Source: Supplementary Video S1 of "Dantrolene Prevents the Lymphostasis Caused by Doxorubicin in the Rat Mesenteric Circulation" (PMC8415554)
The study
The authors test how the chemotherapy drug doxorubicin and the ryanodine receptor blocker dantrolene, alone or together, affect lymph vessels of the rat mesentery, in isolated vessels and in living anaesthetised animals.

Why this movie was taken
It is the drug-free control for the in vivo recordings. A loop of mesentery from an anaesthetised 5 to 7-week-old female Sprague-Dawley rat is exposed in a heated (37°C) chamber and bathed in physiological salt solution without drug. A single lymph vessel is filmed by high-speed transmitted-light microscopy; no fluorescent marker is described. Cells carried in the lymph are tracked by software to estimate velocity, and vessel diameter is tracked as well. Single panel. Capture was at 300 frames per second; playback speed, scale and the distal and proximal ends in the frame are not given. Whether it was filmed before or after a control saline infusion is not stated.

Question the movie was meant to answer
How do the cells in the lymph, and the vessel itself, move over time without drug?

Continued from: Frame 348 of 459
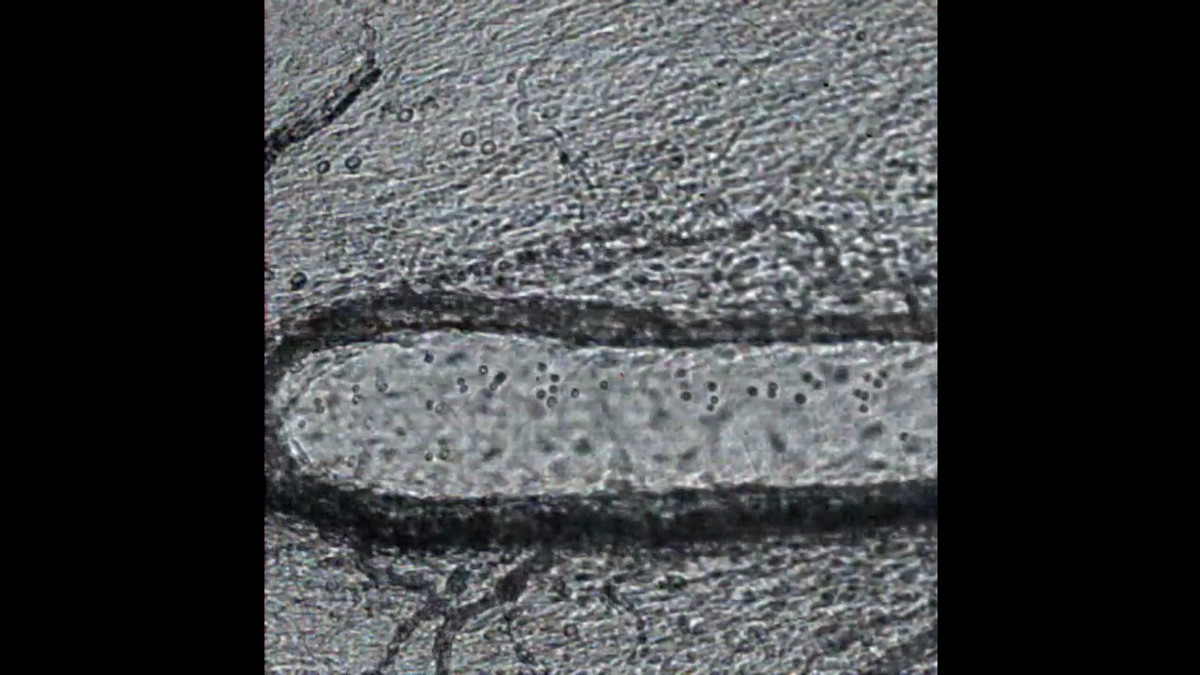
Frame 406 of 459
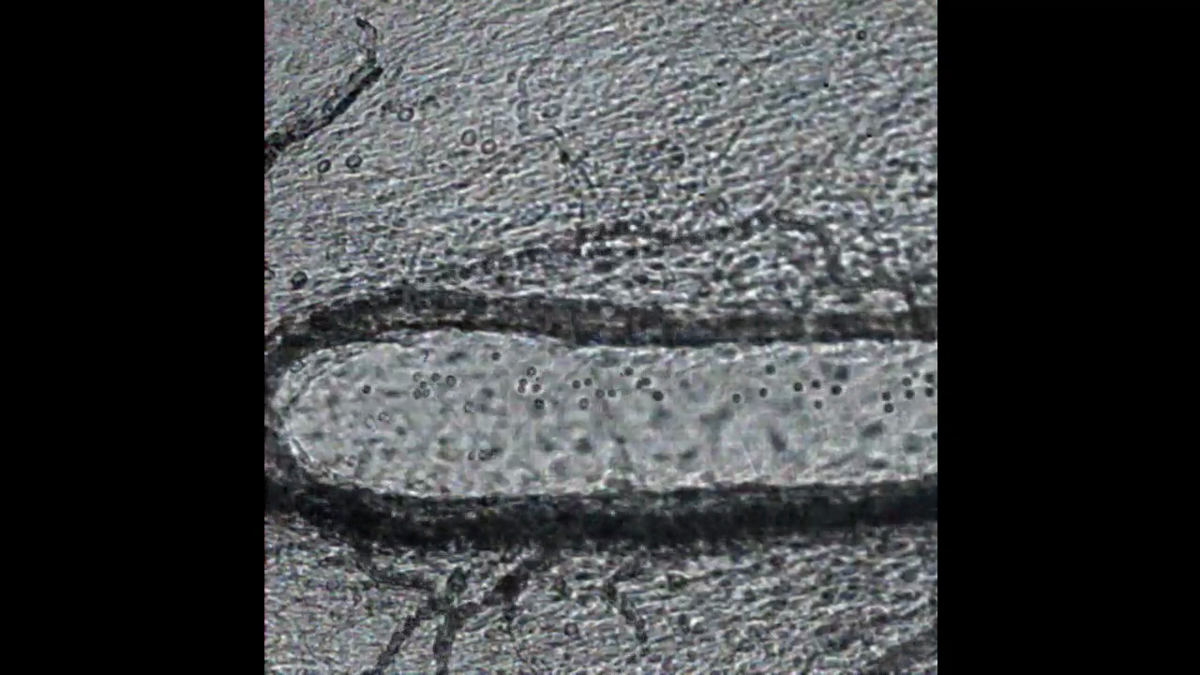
Lymph shuttles twice but gains ground on the second swing, so a reversing pressure gradient still leaves modest net transport away from the rounded end. Most cells keep recognisable groups. A cluster in the upper half moves out by roughly a quarter of the lumen's width, falls almost back to its start, goes out further in a second, longer push, then begins to return. It finishes about a third of a width ahead.

The pale pair near the lower wall makes the same turns with smaller excursions, as shear predicts. But a single cell nearer the upper wall swings further than the cluster, so focal depth must matter as well as distance from the visible walls.

The lumen neither narrows nor widens with either swing, so the rhythm is probably imposed from outside, by breathing, a pulsing neighbouring artery or adjoining lymphangions. Without a known playback rate, its period cannot separate these. No valve here stops the backflow.

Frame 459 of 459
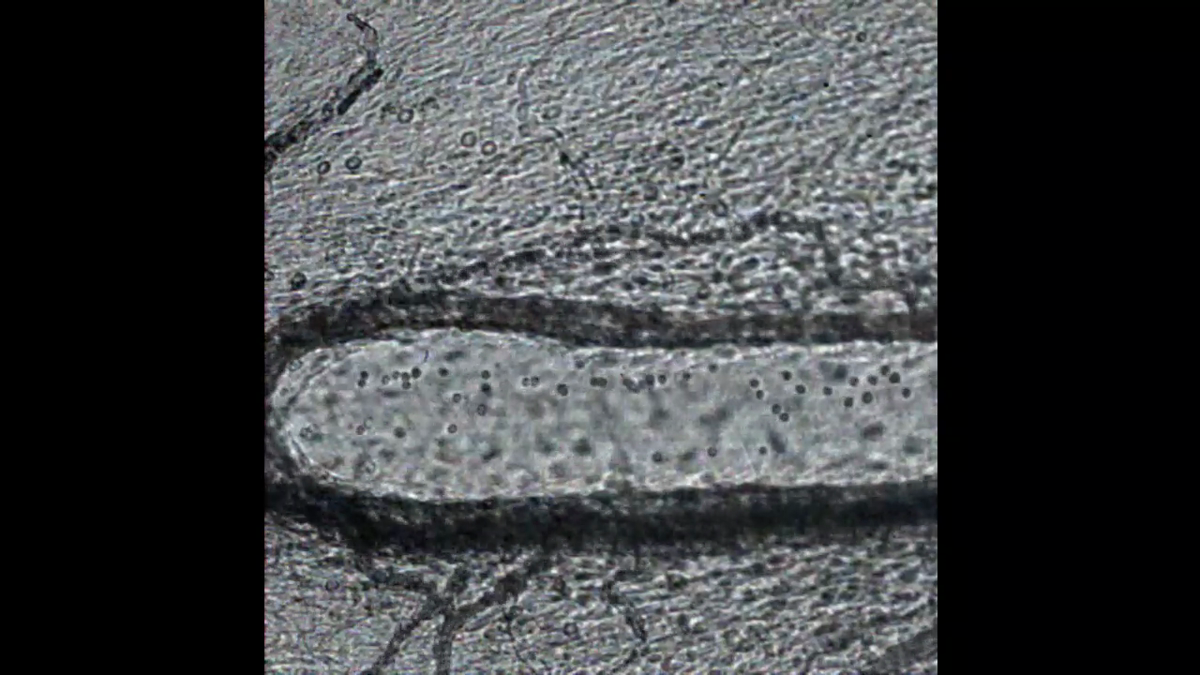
After pausing, the lymph slips back once more toward the rounded end, then surges outward, so this segment ends the recording with a strong stroke through it. Cells first barely move. A cluster in the upper half then falls back by about a quarter to a third of the lumen's width, and the pale pair near the lower wall by rather less. A dark cell near the cluster appears to retreat at least twice as far, again suggesting a faster depth.

From about frame 437 the flow turns outward and speeds up to roughly a third of the lumen's width per frame, then slows toward the close. Cells in the upper half are carried by about four lumen widths and the slower pale pair by about two. Fresh cells crowd in through the rounded end and form a file under the upper wall, so net transport is clearly outward.

The lumen does not narrow. Near the rounded end it widens by a few per cent as the stroke arrives, and the rest keeps its width. The same order, inflow then stretch, came just before the strong contraction earlier; no contraction follows before the recording stops. This stroke is therefore probably driven from beyond the rounded end, and the visible wall only yields to it.

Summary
This drug-free collecting vessel contracts strongly once, and lymph also shuttles between strokes; cells ride passively. The movie opens with lymph streaming away from the rounded end (frames 2-20) as the lumen there finishes filling. Until about 155 lymph swings to and fro while the wall is quiet. From 156 it surges away from the rounded end, stretches the lumen there by 3-4%, and from about 167 both walls draw in along the whole view, almost together. Peak flow, over a lumen's width per frame, comes near 177. Narrowing is deepest at 189-198: 30-40% near the rounded end, 17-27% further along. This is most likely contraction of lymphatic muscle. Because the surge starts first and lymph keeps entering through the rounded end, an upstream lymphangion probably contracts too. A rough volume balance, assuming a round lumen and parabolic flow, lets the visible squeeze supply about a quarter of the surge. Backflow from 188 to 216 refills the relaxing segment. Outward flow then resumes while the wall is still recovering, and resting width returns near the rounded end only after about 290. Further outward pushes at 303-317 and from 437 come without narrowing. Net transport is away from the rounded end. Real times are unknown because playback speed is not given.

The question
The movie answers this partly. Without drug, cells reverse repeatedly at low speed (20-155 and 318-436), surge before and during a contraction (156-187), flow back as the wall relaxes (188-216), then move outward in a long stroke that fades by 290. Two later pushes need no local squeeze. Cells near the walls and at some depths move several times more slowly, as in sheared, viscous flow. The vessel narrows between 167 and about 195; mid-segment is nearly recovered by 207-213, but near the rounded end the lumen is still about a fifth narrower at 232. One contraction cannot give a beating rate; none follows in the remaining 260 or so frames. Absolute velocity and diameter need scale and timing, the fastest cells were hard to match, and a drug effect needs the treated recordings.

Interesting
The rounded end passes lymph both ways during the quiet swings, but during the backflow after the contraction cells beside it hardly move while cells mid-segment retreat more than a lumen's width. A valve there that rests open and closes after a beat would explain this; other work finds lymphatic valves biased open at rest (PMC6650476). The displacement pattern is clear, the valve is inferred. It would make "away from the rounded end" the forward direction. Focusing on the leaflets with paired pressure measurements would test it.

Narrowing begins within a few frames everywhere, but relaxation does not: mid-segment is half recovered by about 200, the open end by about 218, and the part near the rounded end by about 225-245. Muscle may let go at different times, or backflow may open the nearest wall first. Diameter traces at several sites with calcium imaging would separate them.

The strong contraction follows an inflow that stretched the lumen near the rounded end by 3-4%, and a similar stretch, up to about 5%, appears at 459. Stretch promotes contraction in other lymphatics, so inflow may trigger the beat, but one example cannot show this. Longer recordings could test whether such a stretch predicts the next beat.

